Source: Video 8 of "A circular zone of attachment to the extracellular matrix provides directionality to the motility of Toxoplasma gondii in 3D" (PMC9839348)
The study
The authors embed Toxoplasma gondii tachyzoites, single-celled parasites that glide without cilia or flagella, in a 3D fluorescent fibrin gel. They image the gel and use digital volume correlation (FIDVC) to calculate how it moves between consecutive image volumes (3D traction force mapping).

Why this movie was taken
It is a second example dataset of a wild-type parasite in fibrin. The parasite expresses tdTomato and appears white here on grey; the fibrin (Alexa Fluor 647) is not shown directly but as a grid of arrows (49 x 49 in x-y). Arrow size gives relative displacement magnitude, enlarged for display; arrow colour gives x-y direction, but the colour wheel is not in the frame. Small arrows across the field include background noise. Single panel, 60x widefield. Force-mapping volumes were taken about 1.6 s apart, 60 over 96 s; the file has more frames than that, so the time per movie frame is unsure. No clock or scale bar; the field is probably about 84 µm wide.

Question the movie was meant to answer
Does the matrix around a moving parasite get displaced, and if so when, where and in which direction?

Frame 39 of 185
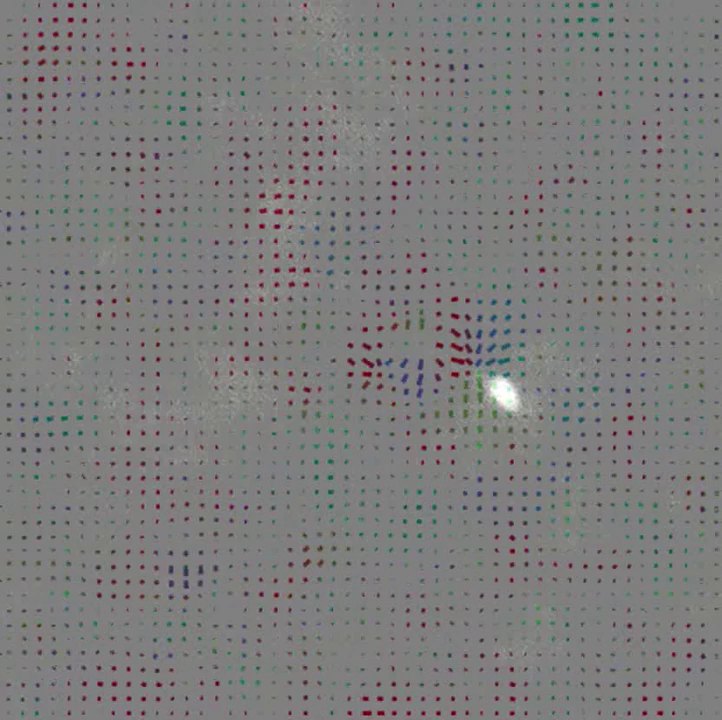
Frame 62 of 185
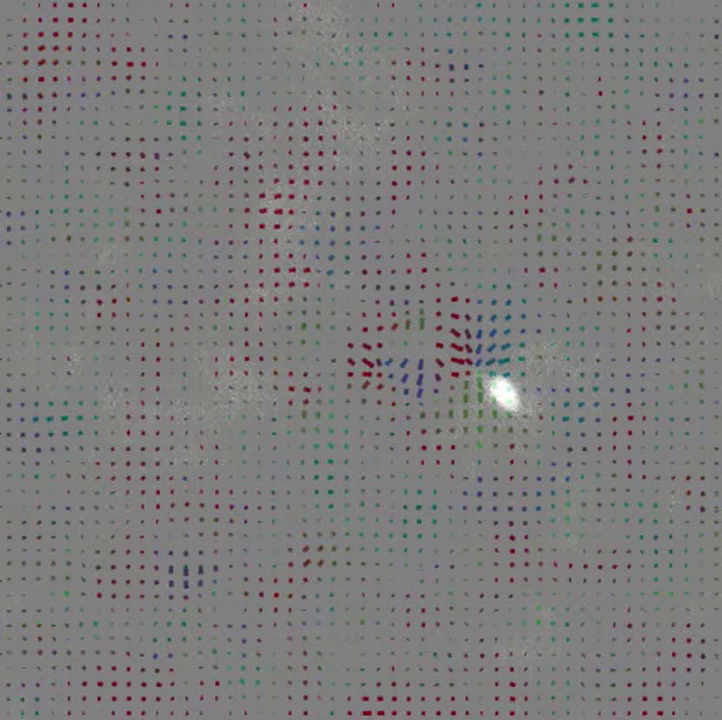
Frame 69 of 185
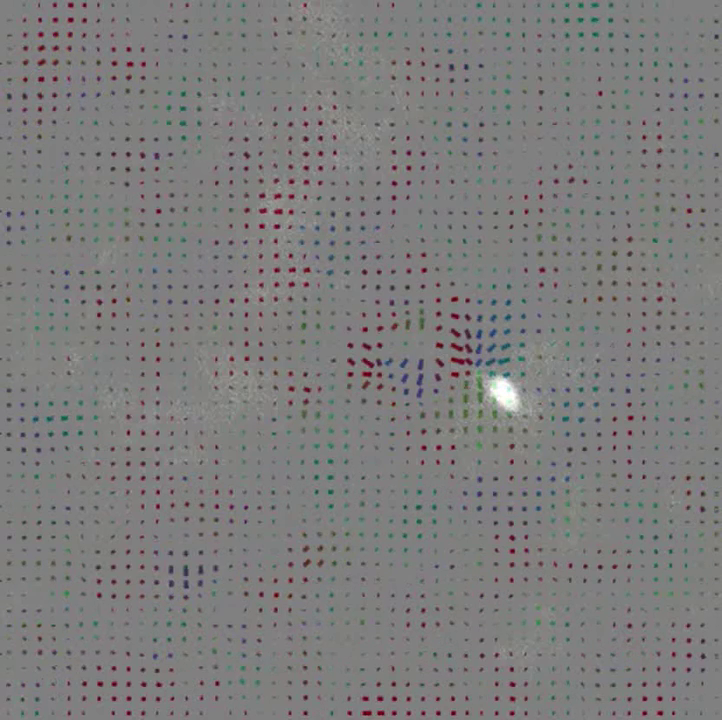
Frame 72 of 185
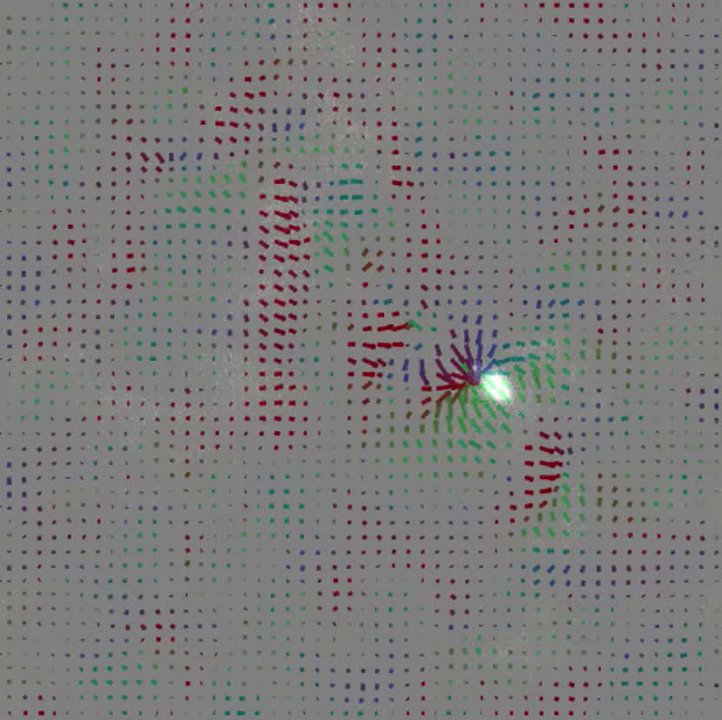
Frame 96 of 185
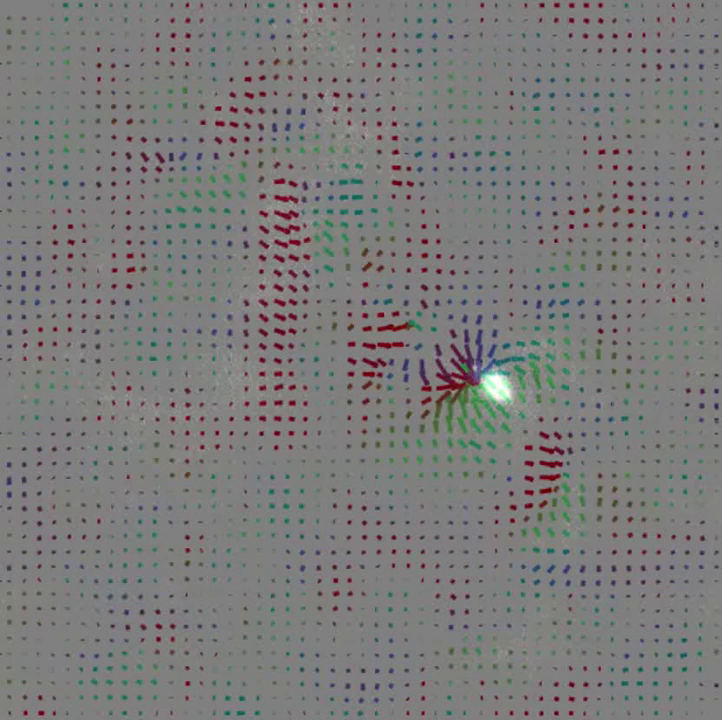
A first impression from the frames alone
Fibrin is drawn inward from nearly all sides to one point at the front of the parasite, a pinch and not a front-back dipole. Seen: in four successive maps the fibrin arrows near the cell point to one site at its leading end. They come from ahead and both flanks, and also from behind, where fibrin moves forward with the cell. The pattern is fullest in the maps starting at 72 and 102. Established: simple rearward transport of adhesins along the body should push fibrin backward beside the cell, and a body wedging through mesh should push fibrin outward. Inference: neither alone fits. A circumferential grip at one narrow zone, reeling fibres in from ahead and reacting against fibres behind, fits better. In-plane convergence from all sides also implies local fibre compaction or compensating motion in z, which this view hides. Background arrows stay similar in size between maps, so simple per-map rescaling is unlikely to explain the rise.

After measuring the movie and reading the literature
Gliding parasite pinches surrounding fibrin inward: already reported
In four of six maps of one gliding parasite, the surrounding fibrin moves inward from every in-plane side to one nearly stationary spot as the parasite passes through it, which is the main result of the source paper.

A gliding Toxoplasma cell has no legs, so it must hold something outside itself. Here the fibrin gel shows where. First, the limits: this is one parasite, six maps, and its vectors in z are not in the movie, so full symmetry around the body cannot be tested. The 185 frames are these six maps, each held for about thirty frames.

I turned arrow colour into direction using the wheel in Figure 4 and measured inward motion in eight sectors around the point of strongest convergence. In four of six maps every sector is inward, averaging 0.10, 0.24, 0.29 and 0.18 in arbitrary units, above the highest distant grid point in the same map (0.04 to 0.14). The first and last maps give 0.04. The first map also has all sectors weakly positive, so size, not sign alone, carries the claim. The pull is uneven, weakest ahead in map 72.

Two details need correcting. The meeting point wanders by up to 1.8 um, about one grid spacing, with no forward trend, while the cell centroid advances 3.2 um; by map 132 the pinch sits at a waist between two lobes. So the parasite passes through it and does not carry fibrin along. And the background is not constant: distant fibrin moves up to about twice as much during the pull, while a quiet quadrant does not follow.

A second parasite, in video 7, is clearly inward in two of ten maps and outward in two; still parasites show almost none. The paper's 3D view of that parasite is inward in z too.

The best reading is a grip around the body that pulls fibrin in. A push through a pore has the wrong sign, and front-to-back pull alone does not give inward motion on both flanks. A continuous adhesive ring is inference.

None of this is new. Figure 4D is this very dataset, with inward arrows and the constriction marked. The text rejects the pore and proposes a fixed circular attachment zone. A moving MIC2 knockout shows no detectable pull; for MyoA I read only the legend.

One loose end lies outside the published crop. A strip of fibrin about 26 um away moves roughly toward the cell, in step with the pull. Successive noise maps should anticorrelate, as in nine of nine video 7 pairs; here two active pairs persist (+0.36, +0.28) and one is near zero. But fibrin on the strip's cell-facing side moves the opposite way, an unseen parasite is possible, and it is one event. It is a lead, not a result.

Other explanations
1. Squeezing through a pore: predicts outward push; near the sink 4 of 4 active maps are inward in every sector. About 3%.
2. Rearward transport only, or a front-back dipole: flanks are inward, and net motion along travel is forward in maps 72 (+0.099) and 102 (+0.034), near zero in 39 and 132. About 3% as a full account; an axial part is not excluded, and hidden arrows could bias the net value.
3. Display rescaling or correlation noise: noise reverses between successive maps (far-field correlation -0.22 to -0.43 in 9 of 9 pairs of video 7), while the active maps here persist at +0.36 and +0.28. The pair 39-72 is near zero (0.02). About 2%.
4. Apparent convergence from z motion: not testable for this cell; the paper's other 3D example is inward in z too. About 2%.
5. Elastic recoil: should point outward. Seen in video 7 (249: -0.099), not in these six maps.

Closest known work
PMC9839348 (opened): same data, same observation, same interpretation; nothing is left as new for the claim given. What this check adds is numbers, and an undiscussed far-field motion in one movie.
PMC12884444 (opened, word passages only): Plasmodium sporozoite traction; different species, no inward-ring passage found.
PMC11631758 (opened, passages): model of Toxoplasma actin flow with a stationary patch; cites the source paper, no matrix map in the passages read.
PMC11463423 (opened; no match for constriction, traction or fibrin).
PMC10400639 and PMC10797481 (not opened; abstracts seen): long-range force transmission through fibrous matrix by animal cells, a lead for the far field only.
Munera Lopez 2022 (not opened): according to the source paper it saw constrictions and attributed them to pores.

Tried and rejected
Arrow-by-arrow segmentation merged long arrows and gave poor orientation-hue agreement, so I used per-pixel hue smoothed over the grid; magnitudes are relative, not nm. Far-field motion did not follow the faint white haze (correlation -0.03 to -0.09 in active maps). Global rescaling rejected by the quiet quadrant. Fibrin reeled along with the cell: not supported, the sink has no forward trend.

